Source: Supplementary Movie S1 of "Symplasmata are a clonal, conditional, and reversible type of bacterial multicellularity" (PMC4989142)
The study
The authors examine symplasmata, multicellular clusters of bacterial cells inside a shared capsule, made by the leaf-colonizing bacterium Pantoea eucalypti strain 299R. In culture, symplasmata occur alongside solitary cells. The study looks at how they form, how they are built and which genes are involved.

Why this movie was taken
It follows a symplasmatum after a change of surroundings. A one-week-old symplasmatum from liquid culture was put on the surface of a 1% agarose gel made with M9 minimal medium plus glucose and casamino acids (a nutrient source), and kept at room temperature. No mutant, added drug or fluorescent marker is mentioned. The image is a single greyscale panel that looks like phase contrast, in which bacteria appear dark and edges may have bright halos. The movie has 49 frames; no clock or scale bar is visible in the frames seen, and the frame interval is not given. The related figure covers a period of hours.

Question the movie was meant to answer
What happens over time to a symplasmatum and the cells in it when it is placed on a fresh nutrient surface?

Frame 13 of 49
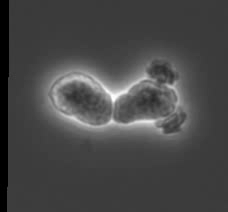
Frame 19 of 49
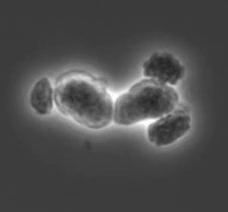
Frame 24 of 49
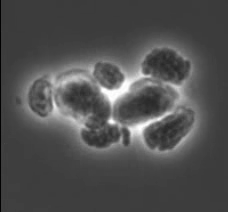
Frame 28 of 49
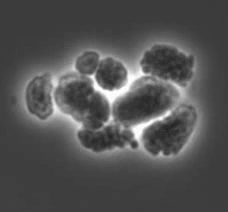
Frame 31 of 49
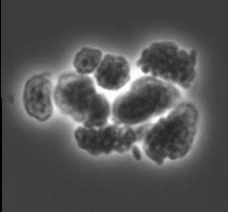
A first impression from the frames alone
One symplasmatum lobe vents repeatedly through different sites rather than bursting once. Frames: the far end draws to a point in frame 13. A mass is outside on a thin neck by frame 14. New masses then appear at the shoulder (about 20), the opposite waist flank (24) and the far side (28). The neck is gone by frame 16, and a pale border lies between the lobe and its spilled cells by frame 27. The lobe stays bounded throughout. Inference: pressure rebuilds after each local failure, and holes close or plug well enough for the next failure to occur elsewhere. That would make the capsule a tough, self-sealing shell that meters cells out, not a slime that dissolves.

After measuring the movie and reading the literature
Bacterial cluster leaks cells in several separate bursts
In one movie, a walled cluster of leaf bacteria placed on fresh food pushes out four clumps of cells at four different spots, shrinking each time and swelling again after the first two, but whether any hole heals was not tested.

The test that would settle self-sealing, whether a tracer still enters through an old hole, cannot be run on this movie, and pressure was not measured. What can be checked is where and when cells leave, and how the packet's size responds.

A symplasmatum is a packet of Pantoea cells in a tough membrane-like layer within a slimy capsule. In this one movie of a joined pair, the left packet empties in steps. Masses appear outside the tip at frame 14, the shoulder at 20, the opposite flank at 24 and the far side at 28, each between consecutive frames. The packet's outline had grown by about 45% and then falls at 4 of 4 releases, by 4.6, 2.9, 5.6 and 7.2%, under all 36 tracing settings. Pasting the ejected mass next to an unbreached packet does not reproduce the fall at the three sites tried; the flank was not tried. Similar falls at 31 and 33 have no new site, so shrinkage alone does not identify a new hole.

Swelling resumes after 2 of 4 releases. It is firm after the first, reaching 6.8% above the old peak, and marginal after the second, about 1%. Across the tip release, the tip sector shrinks while the rest of the packet enlarges, so that breach did not end confinement. At the other three releases the whole outline shrinks.

The inference that holes close is therefore only partly supported. Net growth falls from 3.1% per frame to 2.4, 1.4, zero and then negative, as a leaky shell would give. Dark bridges remain at the flank and far side, a notch lingers at the tip, and the shoulder mass jumps again at 28. The second packet appears to reuse its two holes and did not shrink at its frame-4 release. The tip hole is the best candidate for plugging: its mass later grows no faster than the cells could. A wall and a jam of cells look alike in phase contrast.

Handling may have triggered the first release, since registration resets just before it, but image detail does not drop there.

The paper already says cells leave 'in rapid bursts' and shows a ruptured membrane; Fig. 4 has three time points of another specimen. The sequence of sites and the size record are what is added. Growth cracking a shell at scattered points is known for coated E. coli, and internal growth releasing daughters for HS-3.

My reading, inferred: successive local failures of a growing shell, refilling early and leaking later, in one packet.

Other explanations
1. Self-sealing, re-pressurised shell (first reader). For: refilling after 2 of 4 releases; tip mass needs no later input. Against: no refilling after 2 of 4; shoulder mass jumps again at 28; lobe 2 seems to reuse sites; dark bridges persist at 2 of 4 sites and a notch at the tip. Bright phase fringes do not prove a wall. As a general rule 0.1; for the tip hole alone 0.35.
2. Packed cells jam in open holes and carry load locally. For: swelling away from the tip continues after the tip breach. Against: nothing decisive. A version of the best explanation; not separable from plugging here.
3. Budding of shell-covered daughter lobes. For: smooth tip and far masses; tip mass has its own rim from about 24. Against: shoulder and flank masses are lumpy and the flank one sheds rods. About 0.1, for tip and far side only.
4. Handling provoked the first release. For: registration edge resets between 13 and 14 (1747 to 0 black px) and lobe 2 masses jump at 15. Against: measured image detail does not drop at 14. About 0.25 for that event's timing. The edge does not reset at 20, 24 or 28.
5. Outline drops are a phase-halo artefact. Against: paste control. About 0.05; open for the flank, where overlap is worst.
6. Masses came from cells already outside. Against: each fills roughly 260-800 px in one frame where none was seen. About 0.03, though the far mass could have come through the shoulder hole (0.15).
7. The shell simply dissolves. Against: a bounded remnant to frame 49. About 0.05; weakening before failure is not excluded.

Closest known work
Nearest on the event itself: PMC4989142 (opened), same movie; bursts and ruptured membrane are stated. Left as new: site count and order, outline falling at each release, renewed swelling, and its loss.
Nearest on mechanism: PMC6904277 (passages opened): E. coli in artificial polyelectrolyte shells; weak shells crack at cell tips, strong ones at randomly distributed places, with bulges from which cells grow out. Same: growth breaks a shell at scattered sites. Differs: artificial shell on single cells, no swell-shrink cycle in passages read.
PMC9555858 (passages opened): HS-3 colonies swell by internal proliferation and crowd out or release daughters, leaving outer layers behind. Differs in organism, scale and no repeated venting in passages read.
PMC4070682 (abstract only): Colpoda cyst wall burst by inner pressure. PMC4511412 (abstract only): modelled discrete sloughing.
Nine searches found no other timed record of symplasmata release.

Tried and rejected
Mass segmentations in checks merged objects with background and were dropped; a check still merges some masses, and merged values (flank before 26, shoulder at 28) were not used. Lobe 2 outline is noisier, so no cycle was claimed; its lack of a drop at frame 4 is reported as contrary. My earlier statement that frame 14 is softer was tested in a border-free crop and withdrawn (3.65, 3.70, 4.03 for frames 13-15); the lower whole-frame value in a check reflects loss of the black edge. My earlier general claim that a breach does not unload the rest of the shell was tested by sector and now holds only for the tip. Halo artefact was tested by pasting, not for the flank. Gap brightness was kept only as weak evidence about sealing.

